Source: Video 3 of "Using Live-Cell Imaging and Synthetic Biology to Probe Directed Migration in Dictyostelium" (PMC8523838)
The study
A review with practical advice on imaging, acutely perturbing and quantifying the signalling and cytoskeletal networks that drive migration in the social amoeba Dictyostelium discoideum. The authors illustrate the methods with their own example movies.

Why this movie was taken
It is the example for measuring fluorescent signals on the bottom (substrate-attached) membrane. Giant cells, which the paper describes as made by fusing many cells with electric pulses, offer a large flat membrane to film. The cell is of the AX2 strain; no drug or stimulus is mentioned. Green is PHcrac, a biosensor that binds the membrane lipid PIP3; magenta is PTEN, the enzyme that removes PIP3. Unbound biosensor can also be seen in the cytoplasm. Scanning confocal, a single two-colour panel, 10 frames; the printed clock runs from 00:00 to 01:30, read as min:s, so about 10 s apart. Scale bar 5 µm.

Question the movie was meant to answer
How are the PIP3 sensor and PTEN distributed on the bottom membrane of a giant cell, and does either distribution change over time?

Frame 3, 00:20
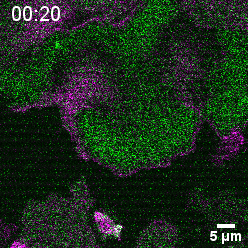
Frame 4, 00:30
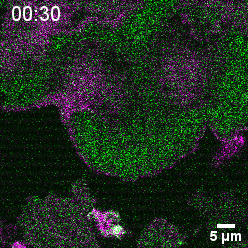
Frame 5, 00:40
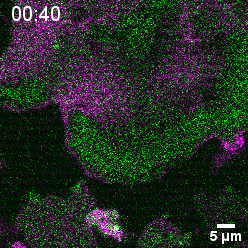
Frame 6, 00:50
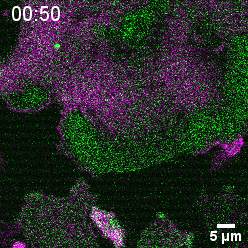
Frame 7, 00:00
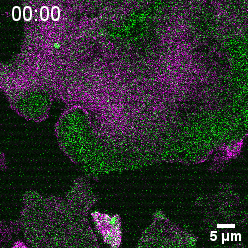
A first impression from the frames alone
A compact PHcrac spot appears, persists and stays almost fixed while the surrounding membrane switches to PTEN. Seen: a spot of roughly 1-1.5 µm is visible at 00:20, is faint around 00:30, and is distinct from 00:40 to 01:30. It barely moves while the cell edge withdraws several micrometres and the nearby membrane becomes PTEN-rich. No notes explain it. Inference: it could be a substrate-anchored PIP3 micro-domain or adhesion-like site that resists PTEN, a ventral endocytic or macropinosome remnant, an internal PIP3-positive vesicle, or a PHcrac aggregate. Position-keeping makes a substrate-linked structure attractive, but the cytoplasm may simply be still there.

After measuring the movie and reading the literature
Bright lipid-sensor dot outlives a passing membrane wave
In one giant amoeba, as a wave of the signalling lipid PIP3 left part of the underside, one micron-sized dot of the PIP3 sensor stayed behind for about a minute; it may well be a small vesicle inside the cell, but its identity was not tested.

What the spot is was not tested: there is no z-section, fluid dye, actin or clathrin marker, or PI3-kinase inhibition, and there is one spot in one cell. What follows separates what is seen from what is inferred.

On the underside of an electrofused Dictyostelium cell, PIP3 and PTEN occupy complementary territories. The first reader noticed a compact PHcrac spot that remained after its surroundings switched from PIP3 to PTEN, and found a substrate-linked site attractive.

The spot is real. It is the strongest compact green object in the giant cell in frames 3-10, about 1 µm wide, and above the 99.9th percentile of cell pixels. It is hinted at in frame 2 and absent in frame 1. It appears inside the PIP3-rich, PTEN-poor band; local PTEN then rises from about 12 to about 100 grey levels while the spot stays bright. Late brightness is saturated, and the fading at 00:30 is within fit error.

Two measurements weigh against an anchored, PTEN-resistant domain. PTEN is not reduced at the spot: the inside/outside ratio is 1.06 against a null of 1.01±0.09, where a hole as deep as that in the wave gives 0.43, a 50% hole 0.69 and a 30% hole a borderline 0.84. And after being almost still in frames 6-9, the spot moves 0.71 µm while a stationary neighbour moves 0.01 µm. A domain much smaller than the blur could still escape the PTEN test, and the stillness in frames 6-9 favours an anchor.

My preferred account, at about 60%, is a PHcrac-positive endocytic vesicle just above the ventral membrane. Movie 4, with another sensor in one single cell, shows loosely similar bodies, some ring-like, nearly still for about 25-30 s (by eye, tracking failed). Light-sheet work describes PIP3-positive macropinosomes surviving while residual membrane PIP3 fades, often tethered for 10 s or more. Against it: no lumen, no cup seen forming, and no visible fading for about a minute although PIP3 is normally converted after closure. An aggregate or drifting organelle remains open, at about 23%.

The source paper uses this movie to show and measure waves. Fig. 6A contains the spot at 00:20, unremarked; its persistence is not printed.

The less ordinary reading is that the basal wave itself shed the vesicle. PMC7614961 says basal waves do not make macropinosomes unless they escape up the side, which counts against it, and one event in one plane cannot overturn that. I rate this a true observation of probably ordinary membrane traffic, with low interest.

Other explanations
1. PHcrac aggregate or pre-existing organelle entering the slice: about 23%. For: saturating brightness, no visible fading, no lumen. Against: it appears inside the PIP3 band and not before, but with 1 event that may be coincidence. Not excluded.
2. PTEN-resistant PIP3 micro-domain in the ventral membrane, substrate-linked: about 11%. For: near-fixed in frames 6-9 while the edge moved 8 µm. Against: no PTEN hole, where one of 50% or more would have been detected and 30% is borderline, and the late 0.71 µm jump. A domain much smaller than the optical blur could escape this test, and green saturation makes the late bleed-through estimate imprecise.
3. Small ventral pit, invagination or unreleased cup: about 5%, not separable from a vesicle at this resolution. For: tethering then release would fit stillness followed by a jump. Against: no direct evidence.
4. Debris on glass or autofluorescence: about 1%. Against: absent in frame 1, no matching magenta signal, and it moves without the stationary neighbour.
5. Noise or duplicated frames: excluded.

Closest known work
Nearest: PMC7614961 (opened in passages). Dictyostelium PIP3 domains close into macropinosomes while residual plasma-membrane PIP3 fades and PTEN is high outside cups; macropinosomes can remain tethered for 10 s or more. Same: a compact PIP3-positive body outliving its domain. Differs: single cells, light-sheet; it says basal waves do not make macropinosomes unless they escape up the side of the cell. Left as new: only that 1 such body appears within a basal wave region of 1 giant cell and outlasts it by about a minute; its origin is untested.
PMC7616836 (opened): stalled-wave model; PTEN excluded from cups, PI(3,4)P2 rising in macropinosomes after closure.
PMC8980073 (opened) and PMC10806400 (opened): PIP3 to PI(3,4)P2 conversion on new macropinosomes; no basal-wave remnant in the passages read.
PMC2851664 (opened) and PMC3199247 (opened): ventral actin/PIP3/PTEN waves and clathrin patches; PMC3199247 notes stationary dark spots in the PTEN layer, whereas this spot shows no PTEN hole.
PMC3737352 (opened): in neurons, PIP3-sensor vesicles emerge where protrusions disappear.
PMC10309190 and PMC5813501 opened, but the search words gave no match. Dormann 2004 (cited) was not opened.

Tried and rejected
Noise, frame duplication and stage drift were tested and rejected. A PTEN hole was looked for, with injected holes as positive control, and not found; power is good for a 50% hole, borderline for 30%. Late brightening or fading could not be quantified because green saturates. Correlation of the texture around the spot is uninformative about cytoplasm movement because wave and edge contrast dominate. Numerical tracking of the Video_4 bodies failed with a script error and was not rerun, so that comparison is by eye. The first drift script failed and was rerun. One event cannot link the spot to the wave statistically.

